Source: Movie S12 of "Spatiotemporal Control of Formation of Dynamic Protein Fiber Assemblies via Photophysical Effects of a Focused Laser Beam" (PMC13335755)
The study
The authors focus a near-infrared (1064 nm) continuous laser at the air/solution interface of droplets of purified porcine brain tubulin, with or without the motor protein kinesin and its fuel ATP, and film what happens. There are no cells.

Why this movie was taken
It belongs to a test in which the laser is scanned along a pattern, two parallel lines each 25 µm long and 25 µm apart, at the top surface of a droplet. The solution holds 20 µM unlabelled tubulin, 150 nM GFP-tagged kinesin, GTP and 3 mM ATP. This is a single grey panel that appears to be the transmission view (no fluorescence marker shown); the broad horizontal bands are probably imaging fringe noise. The printed clock, read as min:s, runs from -00:30 to 06:00; irradiation starts at 0 and stops at 300 s by the figure legend (the methods say 210 s of scanning). The lines are not marked in the frames shown; no scale bar is visible.

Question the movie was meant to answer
What, if anything, changes in the solution during and after the line scanning when kinesin and ATP are present, and how is it arranged over time?

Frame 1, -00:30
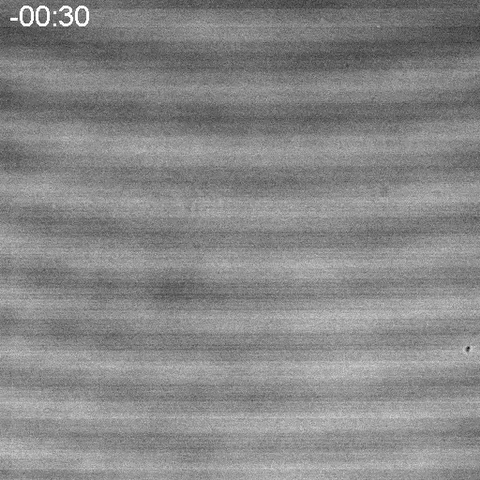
The droplet holds soluble αβ-tubulin dimers, GTP, GFP-kinesin and ATP. GTP-tubulin can add end to end and side by side into microtubules, but starting a new one is the slow step: from other work, 20 µM pure tubulin is near the range where spontaneous nucleation becomes appreciable at 37 °C, and it is less favourable in a cooler droplet. Kinesin hydrolyses ATP to step along microtubules, usually toward the plus end. If motors link neighbouring filaments, they can slide, bundle or disperse them, but without filaments they have no track.

The experiment asks whether a laser scanned along two lines at the air/solution surface makes tubulin gather or polymerise there, and whether active motors reshape the result. Optical forces could concentrate protein locally; mild heating, surface flow or protein adsorption at the interface could also contribute.

Thirty seconds before irradiation, the solution appears unassembled at this resolution: no filaments, bundles or aggregates stand out from the fringe noise, and the lone dark speck near one edge is probably a stray particle. Transmission contrast comes from refractive-index differences, so dispersed dimers, motors and probably even single 25-nm microtubules would escape detection. The baseline therefore excludes obvious dense assemblies, but not small oligomers or sparse microtubules.

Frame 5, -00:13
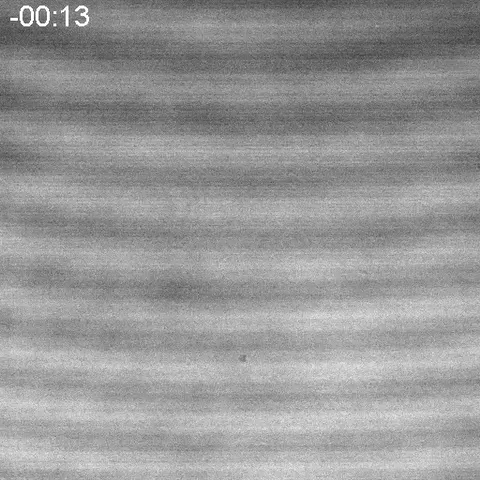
The tubulin and kinesin mixture stays visibly unassembled through these 17 s, still before irradiation: no filament, bundle or dense patch emerges, so nothing at this resolution gives the motors an extended network to pull on. Kinesin with 3 mM ATP therefore does not, on its own, produce visible structures here over this short time, although slow nucleation of sparse microtubules would go unseen.

The speck near the edge is gone, and isolated specks turn up briefly elsewhere, some dark and some bright. This supports the stray-particle reading. They are probably small particles or protein clumps moving through the focal plane, carried by diffusion or by gentle flow in the droplet. Their movement suggests that the liquid near the surface is still fluid rather than gelled, but they cannot be matched from one moment to the next, so flow speed and direction remain unknown. The slight overall brightening follows the fringes and is not evidence of protein gathering.

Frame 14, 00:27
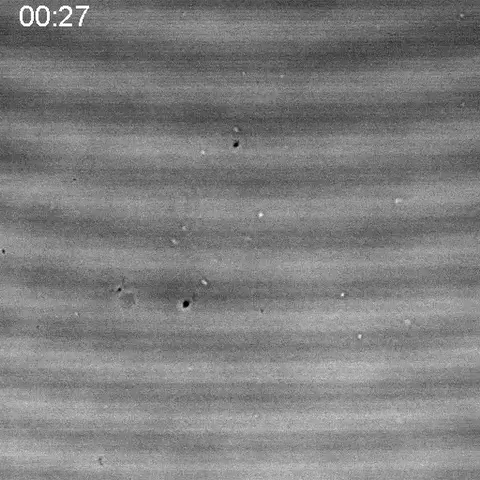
The laser is now bringing particles or small protein clumps into the surface layer, but no filaments or lines have formed. One second into irradiation the solution still resembles the baseline. A compact dark body is visible by 5 s, several specks by 14 s, and many more by 27 s, well beyond the sporadic pre-laser traffic. Heating-driven flow probably carries material inward, with optical forces holding some of it. Fresh clumping of tubulin or kinesin could also contribute, as the faint, irregular patch beside one dark speck might suggest.

The largest dark body stays at one level and sweeps back and forth over about 22 µm (taking the line spacing as 25 µm), at roughly 2.5 µm/s. A second does the same at another level from 18 s. Such regular sweeps over nearly the full line length fit clumps trapped and dragged along the two scan lines. In the companion GFP-kinesin recording of this run, weak peaks of kinesin signal lie at nearly the same places at most of these times, so the bodies probably mark the moving focus. Microtubules remain undemonstrated, so nothing here can yet be assigned to kinesin stepping.

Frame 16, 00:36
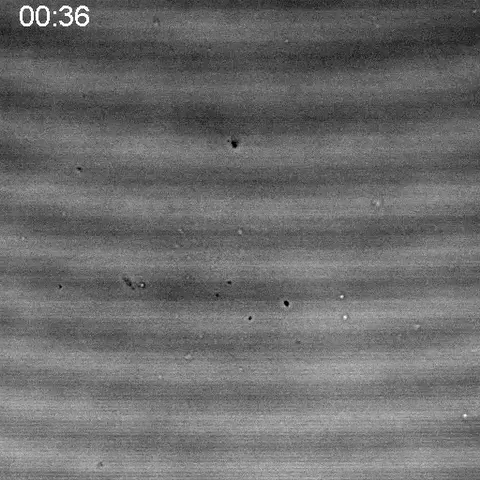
Two dense bodies, probably small protein clumps or particles, now appear to be carried along the laser's two paths. Each stays at a fixed level while its lengthwise position changes: the upper one is displaced one way by 32 s and is back near its start by 36 s, while the lower one advances throughout. This strengthens the trap-and-drag reading, since diffusion or steady flow would hardly keep both to parallel tracks. If their separation is the 25 µm line spacing, the upper body covered about 11 µm each way in 4-5 s, faster than kinesin's usual step rate of under 1 µm/s, so motors need not be invoked.

Small dark specks lie near the lower line, where a short, irregular clump persists almost in place, perhaps adsorbed at the surface. The faint patch beside it has gone, weakening it as evidence of fresh clumping. Diffuse shading near both paths could be early protein enrichment, but fringes make that uncertain. No microtubule bundle or continuous line has appeared.

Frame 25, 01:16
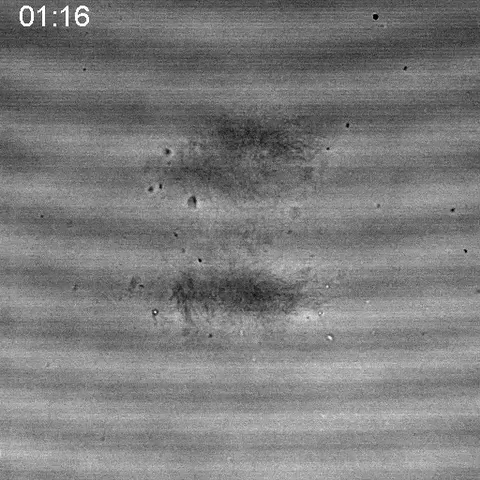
Tubulin has now assembled into fibres along both scanned lines, most likely bundles of microtubules. None are clear at 41 s; the first thin threads appear at the upper line by 45 s, at both lines by 49 s, and by 58 s they form crossing arrays, oblique at the upper line and partly perpendicular to the lower. They cover the paths rather than radiating from the dense bodies alone, so those bodies are not obvious seeds. As the fibres appear, the lower body stops sweeping and stays almost in place from 49 to 58 s, probably because the new mesh holds it.

Taking the spacing as 25 µm, some fibres reach roughly 10 µm by 58 s. Single microtubules at 20 µM tubulin usually grow a few µm per minute, so local concentration probably sped growth, or unseen filaments gathered into bundles.

From 63 to 76 s the fibres shift and bend, then merge into two dense, fuzzy patches about as long as the scanned lines. Kinesin sliding and crosslinking could cause this, now that tracks probably exist, but continued crowding, laser-driven flow or defocus could too. The space between the lines remains only faintly textured.

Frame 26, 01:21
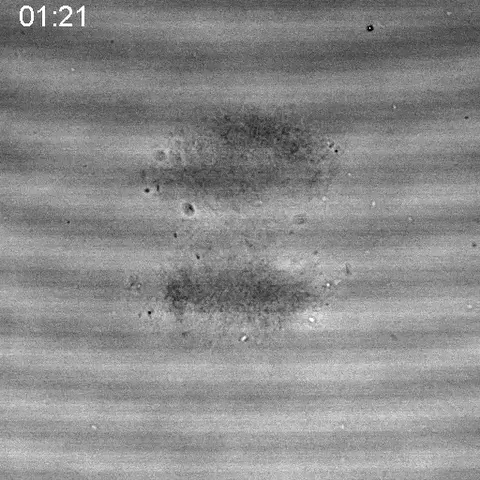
The two microtubule-rich patches now spread outward while losing their fibrous look. Over these 5 s the lower patch lengthens by roughly 1 to 2 µm at each end, taking the patch spacing as 25 µm, and its trailing fibres fade. The upper patch also widens. Both become granular, so the filaments are probably shorter, more randomly oriented or tilted out of the surface; partial defocus could also hide fibres.

Several small bodies around the upper patch shift away from its centre by about 0.5-1.3 µm, which suggests that the network or surrounding fluid is pushing outward. That is about 0.1-0.3 µm/s, within the reach of kinesin sliding antiparallel microtubules apart, but continued growth or laser-driven surface flow would also fit. Without a no-ATP comparison, motors cannot be singled out.

The upper patch looks paler between two denser zones, perhaps from uneven filament density, though fringes overlap there. No continuous bridge joins the patches.

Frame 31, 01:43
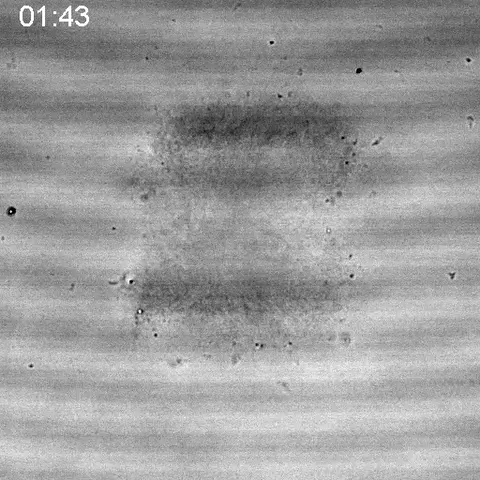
The two microtubule-rich patches are spreading until they probably meet, so the assembly now resembles one broad, sparse network with denser bands near the scanned paths. Fine granular texture fills much of the former gap by 94 s and persists to 103 s, although fringes obscure differences in density there. The lower patch gains about 4-5 µm at each end in 22 s, its trailing end advancing fastest at first and then slowing. The dense outer zone of the upper patch also lengthens.

This front, at roughly 0.2 µm/s, outpaces usual growth of a single microtubule, so filaments are probably being pushed outward or newly formed at the edge. Kinesin sliding could do this, as could flow or continued laser-driven assembly.

Several bodies inside the gap disappear, while specks collect along the network's margin. The network may exclude or push them, but they could also have left focus. Some bodies at the edge barely move, arguing against uniform outward flow.

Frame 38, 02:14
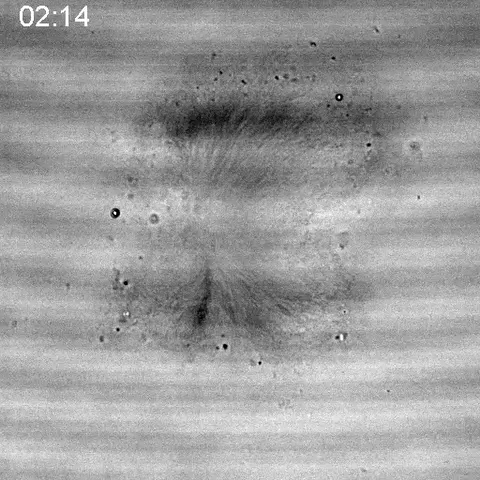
The microtubule-rich network is reorganising from a granular mat into aligned, splayed bundles while it keeps spreading. Near the lower scan line, fine striations crossing the line are clear by 01:52. A dense spot appears among them by 02:00 and becomes an elongated streak about 10 µm long by 02:14 (taking the spacing as 25 µm), while neighbouring fibres fan out beside it. Oblique fibres also emerge through the upper patch and its inner side from about 02:00.

Both fans narrow toward the gap, so the patches may be pulling on a shared, sparse network, though no continuous bridge is visible. The streak is probably filaments gathered into a bundle or a fold where the sheet is buckling. Kinesin crosslinking and sliding could drive this, since kinesin-microtubule mixtures in other work form asters and contractile or extensile networks (PMC10014072); flow or crowding could also align filaments.

The lower patch's ends advance only about 2-3 µm, under 0.1 µm/s, slower than before, while bodies around the margin drift outward at about 0.02-0.05 µm/s. The returning fibres suggest that the granular phase was partly disorder or defocus rather than only filament shortening.

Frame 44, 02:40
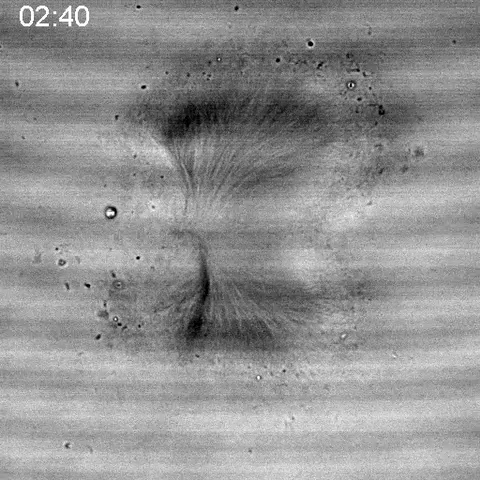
The microtubule-rich network now draws fibres inward to a narrow waist while its outer parts keep moving outward, so it is being stretched rather than simply contracting. Fibres from both scan lines converge off-centre between the lines. Meanwhile the dense outer bands shift away from the lines by about 2 µm (taking the spacing as 25 µm), and small bodies beyond them drift outward at about 0.05 µm/s, except on the side facing the hook, where they barely move.

The upper fibres sharpen from about 02:23, and by 02:36 one flank of their fan has become a smooth, inward-curving edge. Such an edge suggests tension in a crosslinked network, supporting the idea of a shared pull. By 02:40 the upper fibres end within about 1 µm of the lower streak, so the two fans nearly touch.

The streak thickens and lengthens from about 10 to 15 µm, and its inner tip bends into a faint hook from 02:27 onward. Neighbouring filaments probably join this bundle or fold, and the hook could reflect buckling or sideways pull.

Kinesin crosslinking and sliding fit this slow reorganisation, but laser-driven flow, crowding and continued polymerisation remain possible while irradiation continues.

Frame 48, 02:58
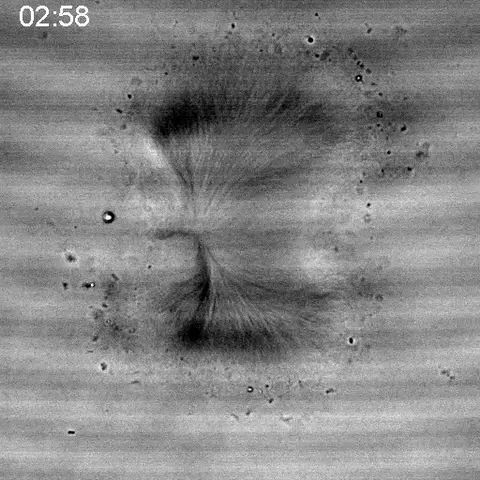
The microtubule-rich network is being drawn into the waist from the lower scan line and turned sideways there. The dense part of the hook grows from about 4.5 to 7 µm (taking the spacing as 25 µm), roughly 0.15 µm/s, with a faint tip reaching a little farther, and it darkens, running parallel to the scan lines. Bundled filaments probably bend as they are fed against the opposing fan, or sliding motors extend the bundle. Flow converging from both lines and escaping along the midline would also bend it this way. The companion GFP-kinesin recording of this run shows kinesin signal along the hook from 02:49, so the bundle carries motors, although their presence does not prove that they drive it.

The streak stays a continuous curved stem from the hook to a dense outer knot, but a paler strand separates along its side and curved fibres enter from both flanks. This favours a gathering point in a crosslinked network over one growing bundle. The outer bands also shift outward by about 1 µm, so the network is stretching as well as converging.

The tips of the upper fibres lie close against the hook, and fine texture radiates around the waist, so the two fans are probably already linked there.

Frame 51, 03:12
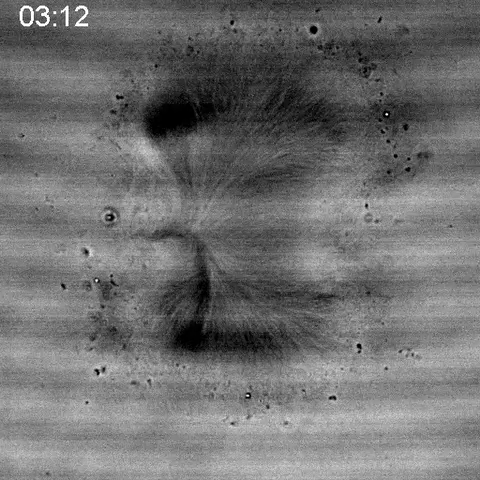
The microtubule-rich network keeps feeding material sideways at the waist while packing filaments tightly at one end of the upper scan line. The hook's faint leading tip moves from about 9 to 11 µm from the stem (taking the spacing as 25 µm), roughly 0.15 µm/s, a speed kinesin can produce; kinesin-1 glides at about 0.6 µm/s in other work (PMC10014072). Its dense part extends more slowly. A neighbouring ringed body barely moves, and bodies on this side show almost no net drift, so simple outflow along the midline looks less likely, although adsorbed bodies would not report flow.

The upper zone gains sharp borders and extends outward by about 1 µm, while fibres just inside it grow paler. Motors or crowding could be compacting filaments, but thickening out of the surface would also darken it. The lower stem remains a continuous curved bundle between hook and knot.

Bodies beyond both outer margins move away by roughly 0.5-1 µm, so slow outward pushing continues. At the waist, texture from the upper fan now runs up to the hook, leaving no clear gap between the two sets.

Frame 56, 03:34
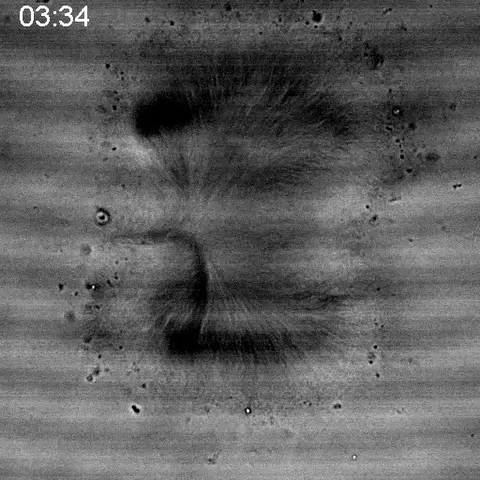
The microtubule-rich network keeps expanding as a whole while its waist still extrudes a bundle sideways. Taking the line spacing as 25 µm, the hook's leading tip moves from about 11 to 14 µm from the stem, roughly 0.15 µm/s. The nearby ringed body now drifts steadily the same way by about 1.3 µm, so some midline outflow or general expansion is present. The hook still outpaces that body, which fits motor-driven sliding or bundle feeding on top of surrounding motion.

Bodies beyond the margins move outward by about 1 µm, and the dense upper zone shifts by about 1.5 µm and the lower knot by about 0.5 µm toward the hook's side. The knot is therefore not a fixed anchor.

Upper fibres sharpen near the waist at 03:20, then fade by 03:34, while curved fibres farther along the fan grow clearer. Tension may be redistributing, or filaments may be tilting out of focus. Nothing changes abruptly around 210 s, one stated scan duration, and the companion GFP-kinesin signal keeps rising on both lines across that time, so scanning probably continues.

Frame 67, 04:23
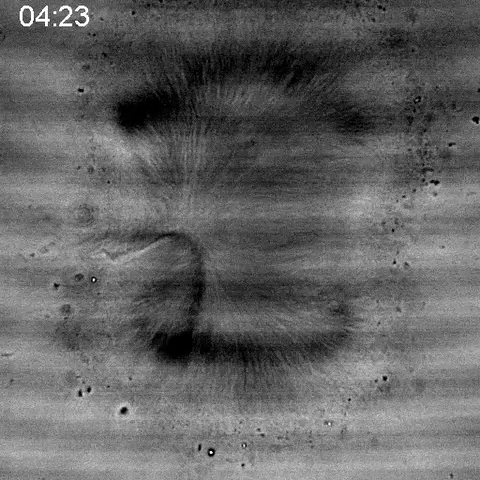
The microtubule-rich network keeps expanding without fresh collapse, its dense bands moving outward while fibres splay beyond them. Below the lower line a brush of roughly perpendicular fibres emerges from about 03:56 and reaches about 4 µm past the band by 04:23 (taking the spacing as 25 µm). Bodies beyond the margins move outward at about 0.04-0.06 µm/s, as if pushed or carried by flow. The upper patch becomes a dense arc around a paler, fibrous centre, suggesting redistribution as well as growth.

The extruded bundle lengthens more slowly, by about 4-5 µm in 49 s. A second strand separates beneath it from about 03:50 and is kinked by 04:23, probably buckling or splitting as feeding meets resistance. Meanwhile the stem pales and nearby fan fibres sharpen around 03:56, then fade, while upper fibres straighten toward the waist; tension or focus may be shifting.

The companion GFP-kinesin recording still gains signal on both scan lines throughout, so the laser is probably still on and laser-driven flow remains possible. The dense bands already lie well outside those kinesin-rich lines.

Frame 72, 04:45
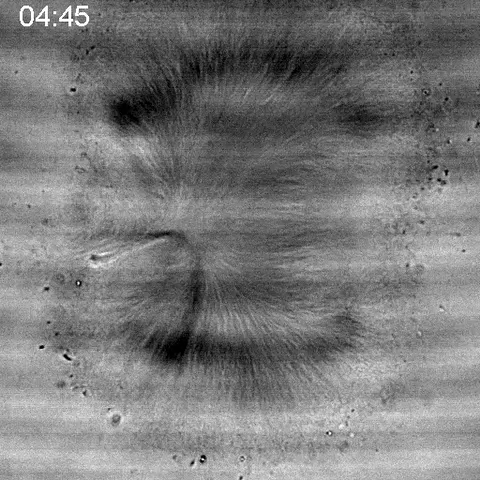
The microtubule-rich network keeps expanding, with its filaments combed into ordered arrays. Bodies on several sides drift outward by about 1-1.5 µm in 22 s (taking the line spacing as 25 µm), roughly 0.05-0.06 µm/s. Fibres sharpen on both sides of the lower band, while the dense upper zone and stem loosen into streaks, suggesting that stretching is separating packed filaments.

From 04:31 to 04:40 the upper fibres still converge on the waist, and others splay from it along the midline. Material drawn in from both lines and leaving sideways would align filaments this way. The kinked strand pulls into a compact-tipped bundle by 04:36, probably a fold or tangled filament ends. Its leading end advances little farther than the nearby body, so surrounding flow or network expansion may carry it, weakening the case for separate motor-driven extrusion.

Kinesin sliding fits these speeds, and the companion GFP-kinesin recording shows motors still accumulating on the lines and along the bundle, but that also means the laser is probably on, so flow and polymerisation remain possible.

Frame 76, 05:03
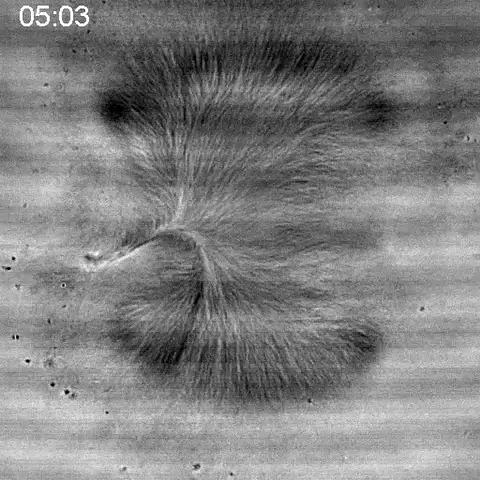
The microtubule-rich network is now clearly one connected array: fibres from both scan lines sweep into a single waist, where they join the curved stem and side bundle. Little changes until 04:58 except slow drift, with a ringed body beside the hook moving out by about 2 µm (taking the line spacing as 25 µm). By 05:03 fibres are sharp nearly everywhere, and one side of both patches has widened by about 2-3 µm.

This abrupt switch brackets the stated 300 s laser stop. The companion GFP-kinesin recording agrees: signal on the lines is at its highest at 04:58 and falls by about half by 05:03, so the laser was on until about 300 s rather than 210 s. Fibres can hardly assemble so widely in 5 s; more likely a heated or deformed surface relaxed and brought existing ones into focus. The stem turning from dark to bright and the loss of many marginal bodies fit this.

The array survives the stop, while the kinesin gathered on the lines starts to disperse; whether motors keep the network moving is not yet shown.

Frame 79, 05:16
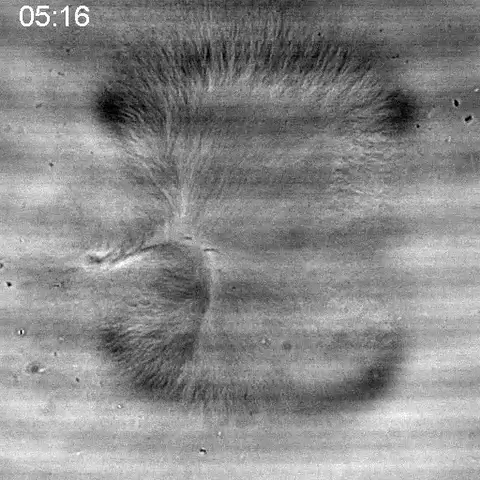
The microtubule-rich network spreads much faster after the laser stops, and unevenly. Taking the line spacing as 25 µm, the upper patch's end on the side away from the hook advances about 3.5 µm in 13 s, roughly 0.26 µm/s, against about 0.05 µm/s before the stop, while its opposite end moves only about 0.5 µm. The lower rim's flank away from the hook advances equally fast, and a perpendicular brush of fibres reaches past the upper dense band. Sliding by kinesin still bound to the fibres could drive this. The sudden onset also fits release of whatever the laser was holding, or a cooling, relaxing surface. The companion GFP-kinesin signal on the lines has fallen to roughly a tenth by 05:16, so fewer motors appear to remain there.

The waist sinks about 2 µm toward the lower line, with short, dark creases appearing where fibres probably fold. On one side of the stem, the lower fan's fibres vanish by 05:07, but its rim persists and the other side stays fibrous. Such one-sided loss suggests tilting out of focus more than depolymerisation. Yet a paler interior by 05:16, and specks inside it, could mean real thinning. Short, wavy fibres remaining in the upper fan may be buckled bundles.

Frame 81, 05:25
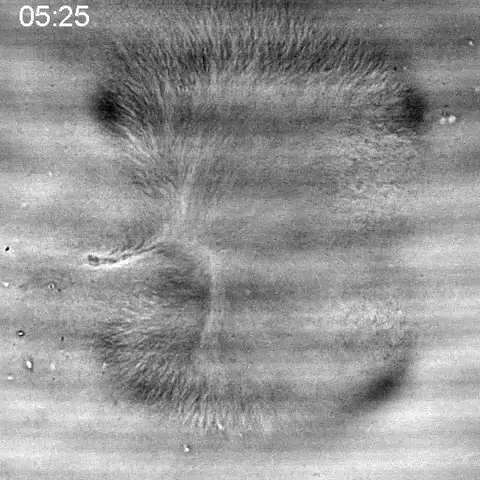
The microtubule-rich network keeps expanding about 25 s after the laser stop, only a little slower than in the first seconds. Taking the line spacing as 25 µm, the upper patch's end away from the hook advances another 1.5-2 µm in 9 s, roughly 0.2 µm/s, while the opposite end moves only about 0.5 µm. The lower rim's dense end moves out by about 1.6 µm, with its outer brush following. A body beyond the hook-side margin barely shifts, arguing against strong residual flow there. Kinesin sliding fits such sustained motion, though surface relaxation remains possible.

The lower rim thins between its brush and dense end, probably as expansion spreads its filaments over a longer edge. The stem pales and broadens while the waist's creases fade, so those folds were probably transient. The hook barely advances, and is no longer the main site of extension.

Fine texture strengthens inside the pale part of the lower patch and its specks vanish, weakening the earlier suggestion of real thinning there.

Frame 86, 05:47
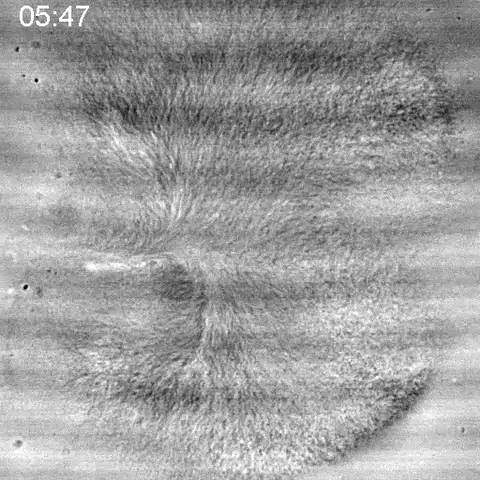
The microtubule-rich network keeps spreading 47 s after the stated laser stop, while its compact ends loosen into a broad fibrous sheet. Taking the line spacing as 25 µm, the upper patch's end away from the hook gains about 5 µm in 22 s, still about 0.2 µm/s, most of it by 05:42. The lower brush advances at least 5 µm, reaching the edge of the field. Such sustained extension fits kinesin sliding fuelled by ATP, although surface relaxation or residual polymerisation could still contribute.

Between 05:34 and 05:38 fibres emerge on the formerly pale side of the stem and across the gap beyond the waist. Such rapid, widespread recovery suggests that existing filaments returned to focus, arguing further against depolymerisation. The lower rim's smooth dark end resolves into short, disordered texture, so it was probably stacked or out-of-plane filaments flattening and spreading.

The waist holds together and the hook's tip stays put; its switch to a bright streak probably reflects height or focus rather than growth.

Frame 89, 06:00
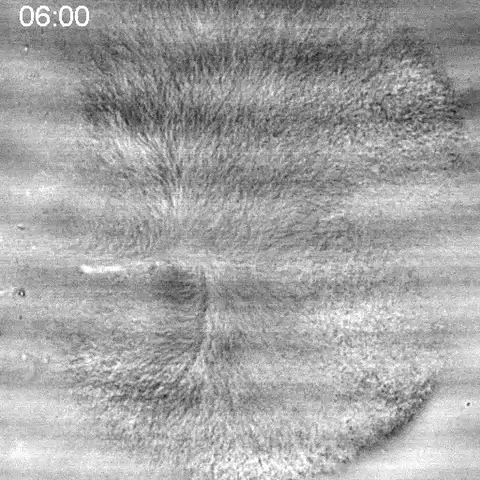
The microtubule-rich network is still spreading 60 s after the stated laser stop, without falling apart. Taking the line spacing as 25 µm, the lower rim's dense flank moves out by about 1.5-2 µm in 13 s, and the upper patch's end away from the hook by about 2 µm. That is roughly 0.12-0.17 µm/s, against about 0.26 µm/s just after the stop, so spreading slows only gradually. Kinesin sliding could drive this, running down as filaments spread or sort by polarity, but a decaying surface relaxation would slow too.

The waist and stem persist, so they are probably crosslinked. Fibres fade beside the stem away from the hook while those on the other side sharpen, and several marginal bodies change contrast, which fits a shifting focal height. The hook's tip moves outward only slightly, little more than a nearby body, suggesting passive carriage.

The structure therefore outlasts the laser, and also outlasts most of the kinesin enrichment on the lines in the companion GFP recording; attributing its remodelling to motors still requires a no-ATP comparison.

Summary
Tubulin carrying GTP can polymerise into microtubules, and kinesin spends ATP walking along them. Motors linking neighbouring filaments can slide, bundle and bend them. Before irradiation the droplet shows no assembly. From 5 to 41 s, particles or clumps collect and two are swept back and forth along the scan paths. Fibres, presumably microtubule bundles, appear at the upper line by 45 s and at both by 49 s, and form dense patches by 76 s. These spread as a granular mat to about 103 s, then reorganise into aligned fans (01:52-02:14) that converge on an off-centre waist. From about 02:27 a bundle bends and extends sideways from it at roughly 0.15 µm/s (taking the line spacing as 25 µm). Meanwhile the dense bands move steadily outward at about 0.05 µm/s, ending 10-13 µm outside the scanned lines. At the laser stop, by 05:03, the array sharpens and shows fibres from both lines joining at the waist. Its margins away from the side bundle then advance about four to five times faster, at up to 0.26 µm/s, slowing only gradually by 06:00. Concentration by the laser probably starts assembly; kinesin sliding, flow and surface relaxation could each drive later remodelling.

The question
The solution assembles into a fibrous network that starts as two patches on the scanned lines (01:21), becomes opposing fans with a shared waist and side bundle (02:58), then is clearly one connected array (05:03). It outlasts the laser and spreads into a broad, more finely textured sheet (06:00), against an empty baseline (-00:30). The movie answers clearly what changes and how it is arranged. It answers only partly why: microtubules are inferred without a tubulin marker. The companion GFP-kinesin recording of this run shows kinesin gathering on both lines and along the side bundle (from 02:49), peaking at 04:58 and mostly gone by 05:20. This supports a 300 s stop over 210 s and places motors on the bundle, but not that they move it. Another two-line recording, whose composition is not stated here, grows radial brushes without a waist or side bundle, and spreads more slowly after its stop. Without knowing its ATP it cannot serve as the control.

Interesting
1. The network breaks the pattern's symmetry: two parallel lines yield one off-centre waist and one kinesin-bearing bundle extruded to a single side. This could be a contraction or buckling instability in a crosslinked network, or converging surface flow. The asymmetry is clear, its cause uncertain. Repeats with reversed scan direction, tracer beads and no ATP would separate these.

2. Fibres appear abruptly after more than 40 s, running obliquely or across the scan paths, while kinesin enrichment is still weak. This could reflect a nucleation threshold, or alignment of previously invisible filaments by flow. I am fairly sure of the delay, less of its cause. Varying tubulin concentration and adding preformed seeds, with labelled tubulin, would test it.

3. Switching the laser off speeds up spreading just as kinesin leaves the lines, and long combed fibres (05:03) give way to shorter, disordered texture behind an advancing rim (06:00). The laser may have held the network in place; sliding motors, surface relaxation or tilting could then spread it. I am confident of the faster spreading and moderately of the disorder. Three-dimensional fluorescence, ATP depletion at the stop and taxol stabilisation would distinguish them.

